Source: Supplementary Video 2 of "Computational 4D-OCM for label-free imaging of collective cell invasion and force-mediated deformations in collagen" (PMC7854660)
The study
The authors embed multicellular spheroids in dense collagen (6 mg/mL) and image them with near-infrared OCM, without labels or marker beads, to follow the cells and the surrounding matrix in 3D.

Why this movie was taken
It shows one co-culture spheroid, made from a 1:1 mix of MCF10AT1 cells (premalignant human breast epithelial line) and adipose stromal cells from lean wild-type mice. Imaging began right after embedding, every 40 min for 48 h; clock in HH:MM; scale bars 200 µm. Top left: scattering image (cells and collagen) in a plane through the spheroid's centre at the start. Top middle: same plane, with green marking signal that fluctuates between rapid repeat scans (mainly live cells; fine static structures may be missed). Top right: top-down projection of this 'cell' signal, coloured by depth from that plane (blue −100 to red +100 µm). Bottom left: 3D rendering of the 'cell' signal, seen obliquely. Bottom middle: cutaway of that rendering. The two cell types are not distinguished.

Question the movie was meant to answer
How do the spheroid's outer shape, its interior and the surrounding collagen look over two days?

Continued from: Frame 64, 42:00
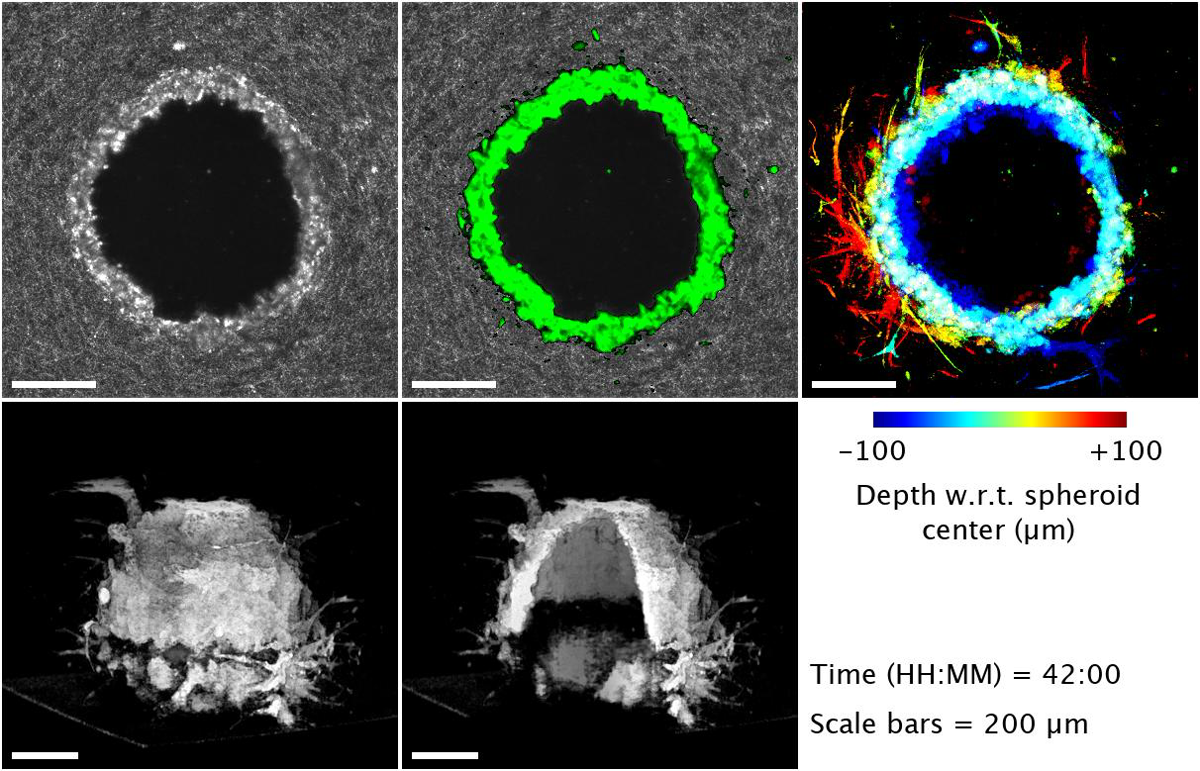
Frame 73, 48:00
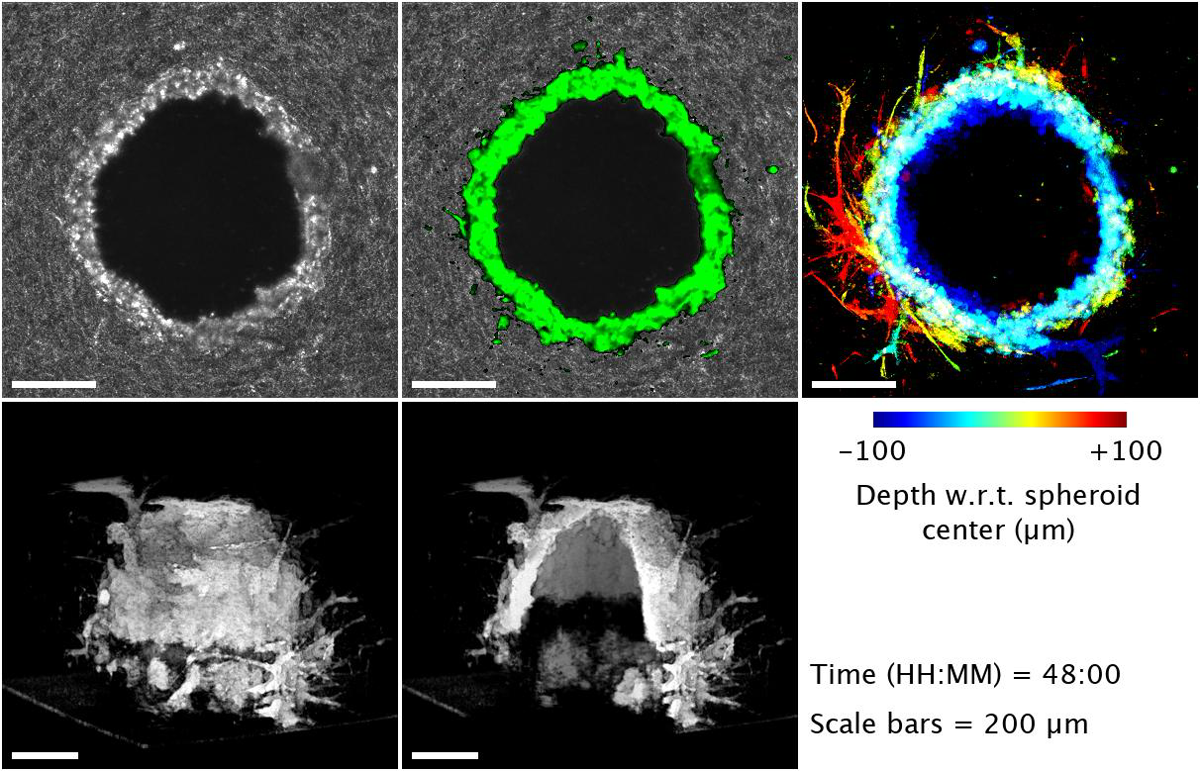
The spheroid ends as a living shell around an empty central region, with change now mostly in the wall, the last of the core and the escaping cells. The shell's outer width grows only about 1%, supporting collagen anchorage. On one flank the wall's live-cell signal weakens further in a slowly spreading patch, where scattering is smooth and grey. The cells there may be less active, dying or differently packed, but shading by overlying tissue could look similar, and the gel just outside is slightly dim too. The last core mass keeps shrinking in the cutaway, to a small patchy remnant beside the deeper flank, so merging with the wall, departure through it or cell loss are all possible.

On the deeper flank, strands merge into thicker, longer branches, probably because stromal cells elongate and follow shared tracks. An elongated cell enters the central plane at about 44:00, first extends away from the shell, then turns and travels roughly tangentially, perhaps guided by fibres running around the shell. Bright streaks lie against it and appear in other spots near escaped cells, as if cells gather fibres locally.

The collagen keeps a faint circumferential texture and shows no radial bundles. Its fibres have nonetheless been drawn inward by several micrometres over two days, while the margin advanced about 60 µm outward. The shell therefore widened mainly by cells entering the gel, not by pushing it aside.

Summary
Cohesion between cells competes with their attachment to collagen. The spheroid starts as a compact ball about 500 µm wide (00:00). Gaps open in its outer region from about 02:00 and fuse into crescents by 12:00. Between 14:40 and 24:00 the inner cells round up and lose most of their strands to the shell, probably because cadherin adhesion and actomyosin tension overcome those links. The living core then leaves the central plane, mostly between 28:00 and 36:00, and is gone from the projected depth range by about 41:20. Its deeper remainder shrinks and retreats toward the more invaded flank until 48:00. It may be pulled, merge into the wall, disperse, pass out of reach or partly die; settling cannot be assumed, because the direction of gravity is not given.

The shell widens by about 18% by 24:00 and only about 6% more by 48:00, while enclosing a cavity nearly 500 µm across. Anchorage to the gel probably holds it open. The gel is not pushed outward: its fibres creep a few micrometres inward while the margin advances about 60 µm, so cells enter the collagen as they pull weakly on it. Meanwhile spikes appear by 06:00, separate spindle cells by 12:00 and dense branching strands by 36:00 to 48:00. These are probably adipose stromal cells using integrins, contractility and proteases to cross the collagen.

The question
The movie answers the question partly: clearly for shape and interior, less fully for collagen. The outer shape changes from a nearly smooth ball to a wider, rough-edged body with strands and single cells in the gel, densest on the deeper flank (00:00, 12:00, 36:00, 48:00). The interior changes from solid to cavitated, then to core plus shell, then to a hollow shell at the central plane (12:00, 24:00, 36:00). The core is first displaced alive; its later dwindling is unexplained. Central-plane collagen keeps a fine, faintly circumferential texture without radial bundles throughout. It moves inward, strongest near the margin in the first day, as traction would cause, and evenly at all distances later, when overall gel shrinkage could contribute. Small bright streaks near escaped cells after about 24:00 hint at local fibre gathering. Collagen is shown only in that plane, while most strands lie elsewhere, so remodelling around invading cells remains largely unresolved.

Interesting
1. The spheroid separates into a cohesive core and an anchored shell. This could reflect sorting, with epithelial cells inside and stromal cells gripping collagen, or tension between similar mixtures. The separation is clear; its cause is not. Label each cell type, compare single-type spheroids, and block cadherin, integrin or myosin; dye entry and ion-transport inhibitors would test fluid secretion.

2. Invasion is densest on the deeper flank, toward which the core retreats. Endometrial stromal spheroids on collagen also migrated directionally and then left a circular matrix defect ringed by cells, although stromal-epithelial co-cultures did not (PMC7892880). Core cells feeding the invasion, pulling strands, core-derived signals or local gel differences could explain it here. The asymmetry is fairly clear, but causation is a guess from one spheroid. Label and track core cells, invert some samples after embedding, repeat many times and cut the strands by laser.

3. A wall stretch that scattered weakly from the start loses more live-cell signal after about 28:00 and looks smooth and grey by 48:00. It could mark dying, quiet or differently packed cells, or shading. Confidence is low. Add viability and caspase dyes, then section and stain the same region.

